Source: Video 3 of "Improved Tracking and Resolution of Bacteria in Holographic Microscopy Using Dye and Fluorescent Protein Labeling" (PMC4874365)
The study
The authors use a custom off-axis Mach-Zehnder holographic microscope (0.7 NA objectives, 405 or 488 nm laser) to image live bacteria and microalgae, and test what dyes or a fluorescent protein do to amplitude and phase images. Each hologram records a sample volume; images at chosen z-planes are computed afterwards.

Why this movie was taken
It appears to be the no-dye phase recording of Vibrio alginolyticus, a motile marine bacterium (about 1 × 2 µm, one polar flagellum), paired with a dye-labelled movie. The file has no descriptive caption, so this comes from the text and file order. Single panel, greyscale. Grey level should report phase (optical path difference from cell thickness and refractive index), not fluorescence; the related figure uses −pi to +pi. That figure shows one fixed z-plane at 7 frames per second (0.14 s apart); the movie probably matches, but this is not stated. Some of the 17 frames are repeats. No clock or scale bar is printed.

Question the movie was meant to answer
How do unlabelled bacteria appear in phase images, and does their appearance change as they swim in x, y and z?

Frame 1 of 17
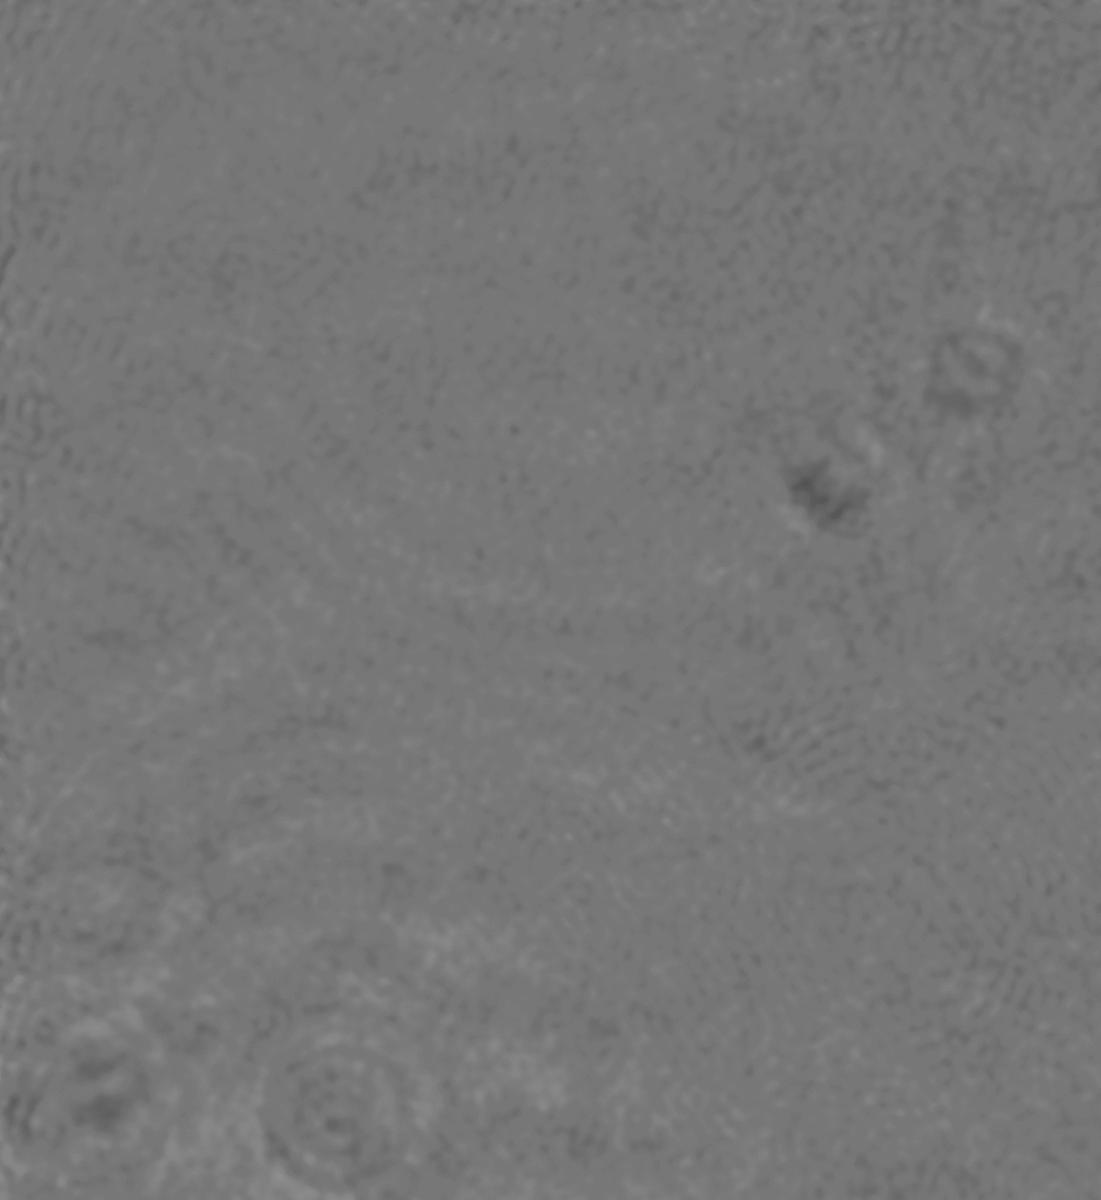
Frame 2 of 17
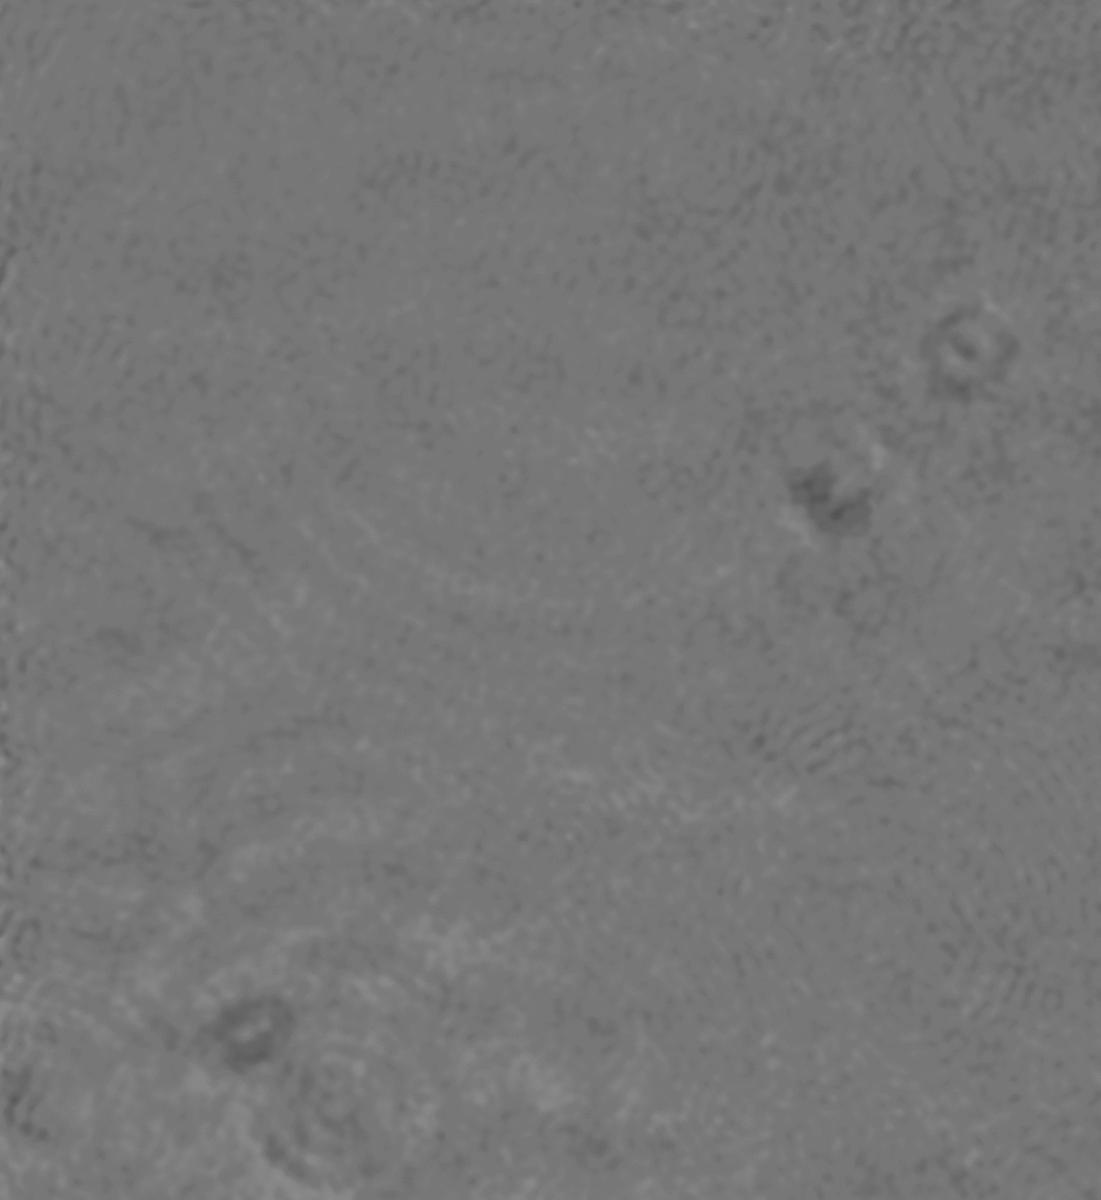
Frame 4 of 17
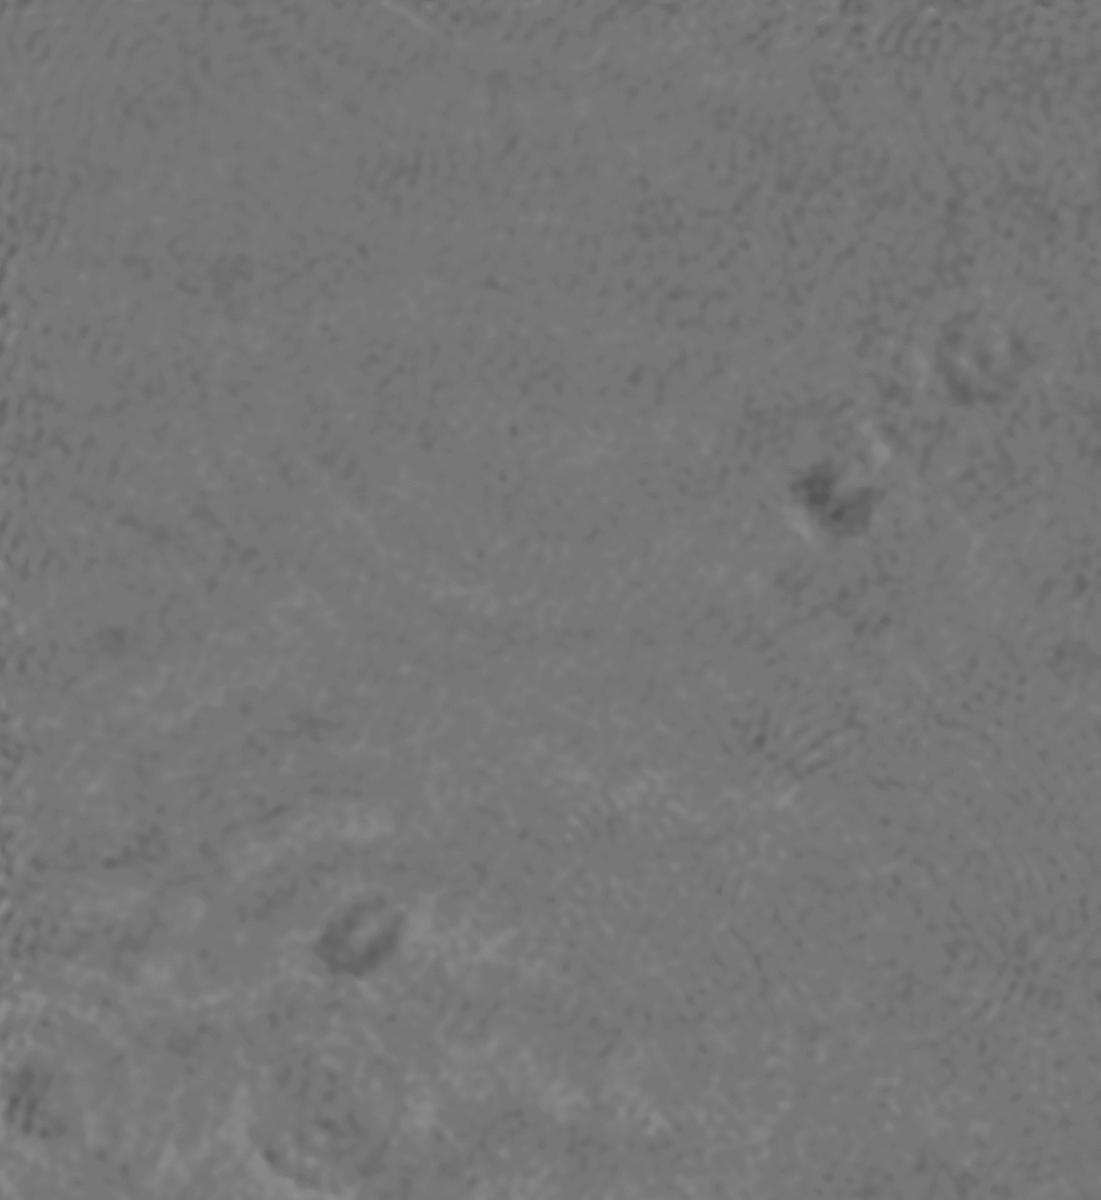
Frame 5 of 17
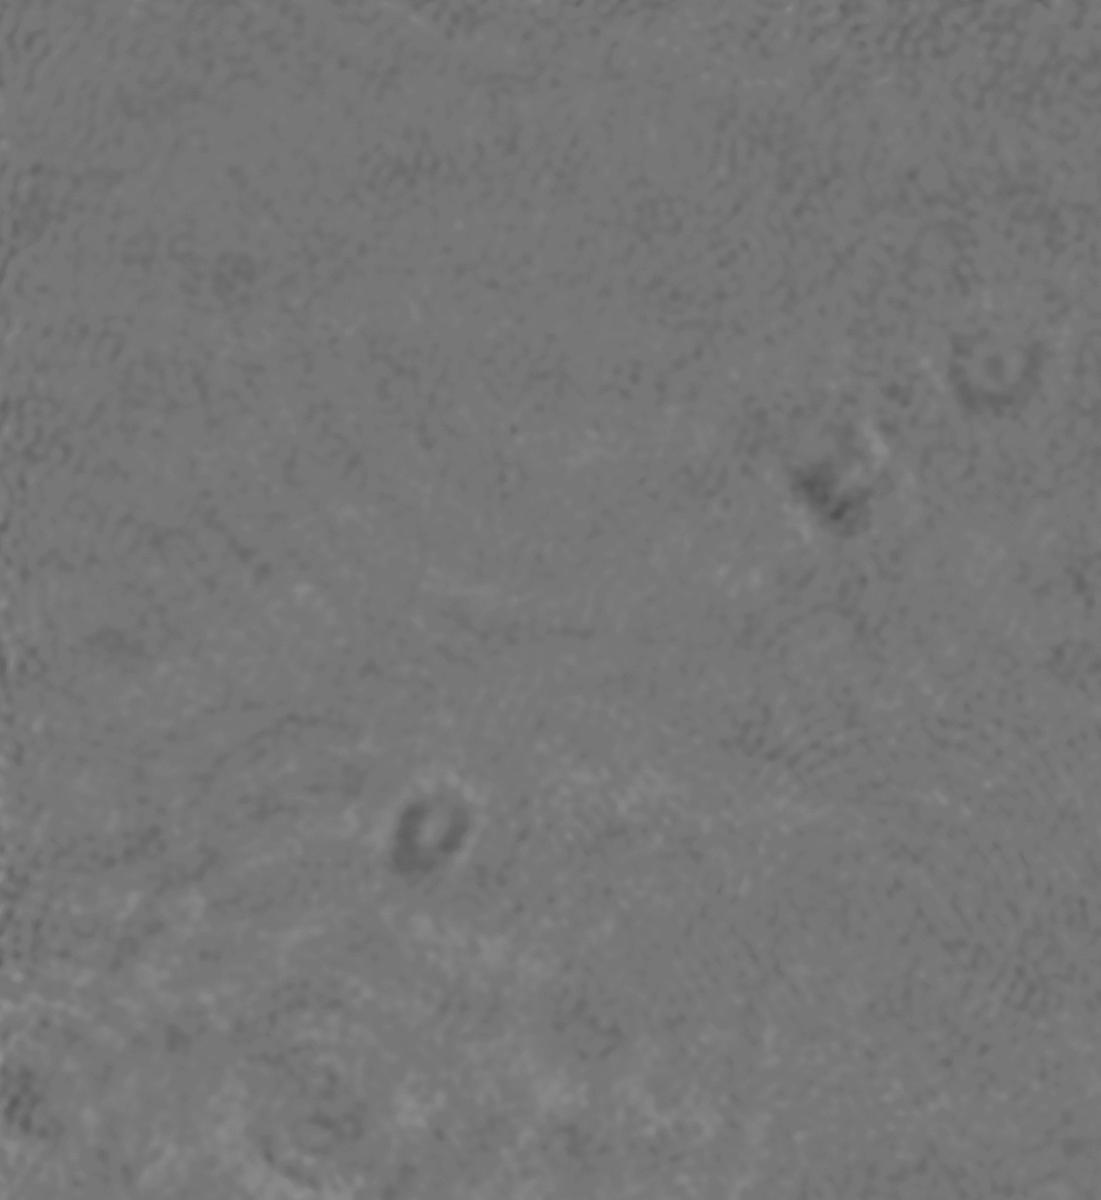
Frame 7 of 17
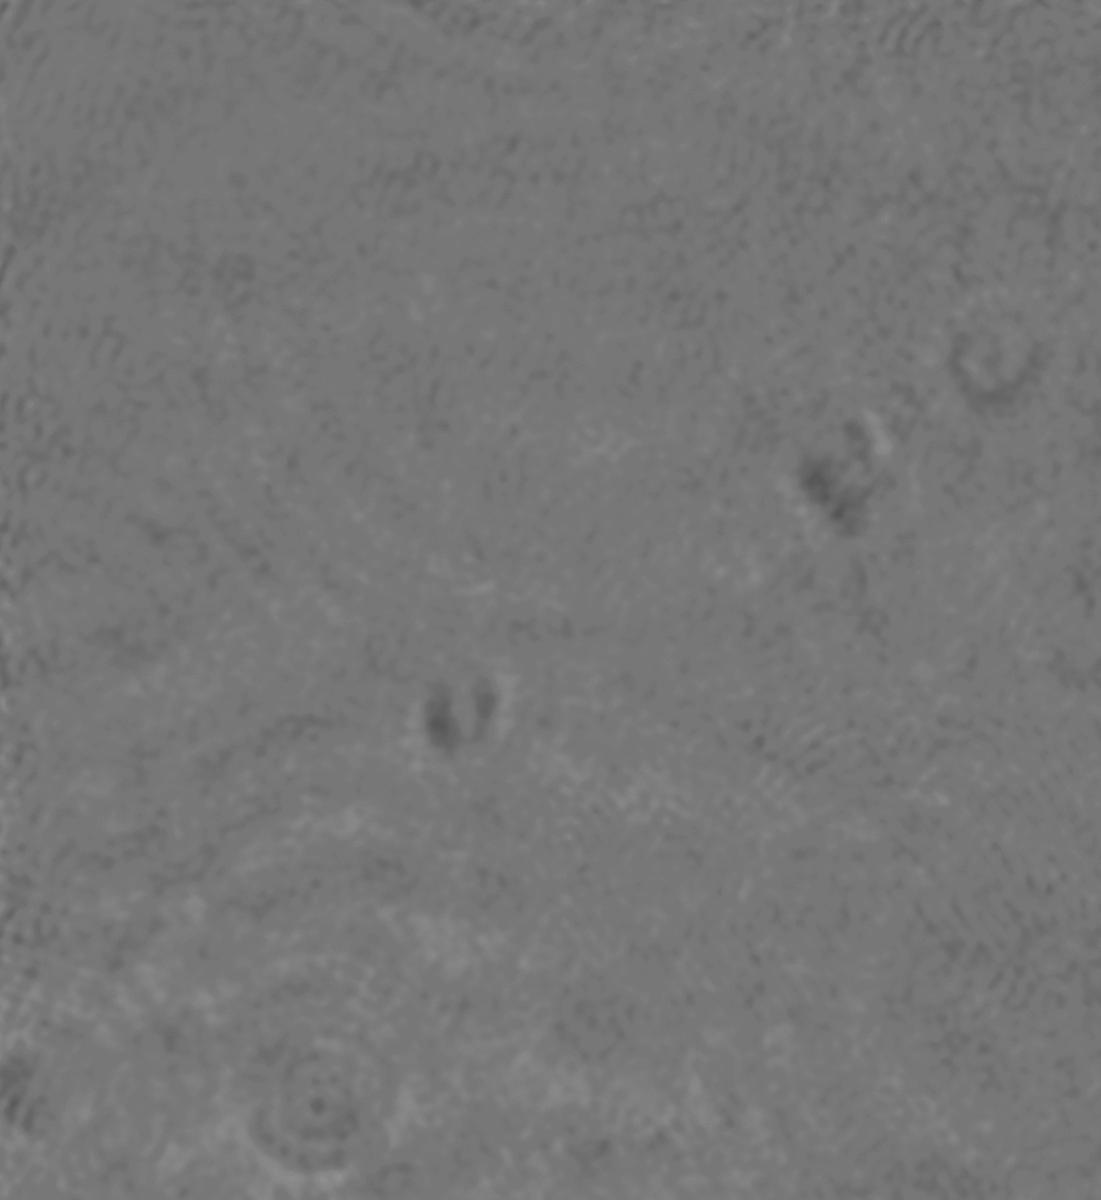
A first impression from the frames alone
The curved run straightens just as the swimmer starts to change depth: possible departure from a glass surface without a reversal. Seen: the swimmer turns by nearly equal amounts in one sense, 17–19° per image up to frame 7, while its ring keeps much the same size in frames 2–5. The turning stops at frames 7–8, as the pattern opens, blurs and then condenses into a body near the plane. The bend eases back in the opposite sense and more weakly afterward. Established knowledge: singly flagellated bacteria follow curved paths near a wall because the body and flagellum counter-rotate next to it, and the curvature falls as they leave. In other work, V. alginolyticus curves near a boundary differently in forward and backward swimming. Inference: the cell may have been held near glass and then escaped at a shallow angle under continuous motor drive. The notes treat the bend and the focus passage separately; their shared timing is new. The later opposite bend needs another cause.

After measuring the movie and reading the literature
Swimmer's curve happens in open liquid, not at glass
One bacterium swims in a gentle left curve that then straightens, but refocusing the recording shows other cells and liquid many micrometres to either side of it, so this curve was not made by a nearby glass surface.

The question was whether a Vibrio alginolyticus cell curves because it is held near glass, and straightens as it escapes. This is one cell with ten usable positions, and no coverslip could be located directly.

The curve is real. Leaving out five repeated frames, the heading goes 41, 57, 73, 77 degrees, then 65, 62, 55, 53 and 59. It bends one way until frame 7, stops, then eases back more weakly. The turns are nearer 15 than 18 degrees.

The shared timing with depth is not established. The phase ring does keep its size, as the first reader said. But Video 1 is the amplitude movie of the same holograms, and joining the two allows numerical refocusing. Depth runs 14.3, 13.8, 10.9, 10.6, 7.0, 5.6, 1.1, 3.1, -1.3, -6.3 um, with scores well above empty background. A flat stage lasting to frame 8 fits worse than a straight descent in 8 of 8 analysis variants, and to frame 7 in 7 of 8. Yet noise draws prefer the straight descent to flat-to-7 only 68% of the time, a flat stage to frame 4 or 5 remains possible, and later descent may be steeper. So depth probably began to change before the bend ended, but the margin is small.

The wall claim fails on separate evidence. In the same field one object focuses near +19 um, another near +33 um in 11 of 12 frames, and a second swimmer near +52 um in two of three frames, moving about 8 um between them. Its scores, 0.39 and 0.36, exceed all 30 empty patches (0.27 at most). Our cell itself goes on to -6 um. Liquid therefore lay on both sides while it curved, by about 38 and 17 um. The scale is uncertain: the optical cut-off and stated pixel size agree, but the Figure 4 scale bar suggests smaller pixels. Even halved, the gaps are several body lengths.

The one independent cell, dye-labelled in Videos 2 and 4, changes depth in 12 of 12 intervals and keeps bending the same way: 0 of 1 repeats.

The likeliest account is ordinary bulk swimming with Brownian or weakly helical wandering; which is untested. Meandering free runs are known from holographic tracking of P. aeruginosa, and wall curvature has been measured with walls located. The paper reports the focus passage but plots no path or wall distance.

Verdict: bend confirmed, shared timing not established, wall departure not supported, low interest.

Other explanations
1. Departure from glass at frames 7-8 (first reader). For: one-sense bend that eases; near-flat steps 2-4 and 5-7; possible later steepening. Against: markers at larger z and the cell's own later positions put liquid on both sides; object A at +6 um lies between its start and end depths; the later bend is opposite. About 3%.
2. Brief wall contact before frame 4. For: a flat stage to frame 4 or 5 cannot be excluded. Against: the same liquid markers. About 1%.
3. Helical or meandering bulk path. For: S-shaped heading record with net descent. Against: less than one period; z noise of about 1.6 um prevents a 3D curvature test. About 35%.
4. Rotational Brownian turning. For: turns of about 15 deg per 0.14 s are plausible for this size (inference, no measured coefficient found). Against: like-signed turns in a row, but only two clear ones. About 50%.
5. Position shift from lopsided defocus patterns. For: patterns are asymmetric at frames 7-8. Against: the bend survives at best focus. About 8%.
6. Motor reversal or flick. Against: largest turn 16 deg. About 3%.

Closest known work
Nearest: PMC3909247 (opened, passages): holographic 3D tracks of singly flagellated P. aeruginosa swimming freely; smooth meandering bends common, helix rare. Same kind of path; different species, longer tracks. Nothing new remains beyond one more short example in V. alginolyticus.
PMC12423643 (opened, passages): curvature rises near glass and tracks arriving at and leaving walls are averaged, with walls located. Same question; our cell is far from glass.
PMC8478464 (opened, passages): V. cholerae backward runs curve more near surfaces.
PMC4659942 (opened, passages): V. alginolyticus 3D run-reverse-flick, mean 48 um/s; no reversal or flick seen here.
PMC4438609 (abstract in search only): E. coli circles near surfaces.
Kudo 2005 seen only as a citation, not read.

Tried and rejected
Peak phase and fourth-power sharpness jumped between local peaks; replaced by dark phase minus |real part|. The conjugate control in a check is symmetric by construction and uninformative; one-sided refocusing is judged by eye in a check. A check returned nothing. My first draft said the amplitude pattern shrinks steadily from the start and that depth was clearly falling before frame 7; a check does not support that strength (frame 4 is larger than frame 2), so both are withdrawn or softened. Registration of Videos 2 and 4 was best at frame offset 0 (0.591 against 0.50). Tests that cannot be run: locating both coverslips, 3D curvature at this z noise, and many cells near glass.

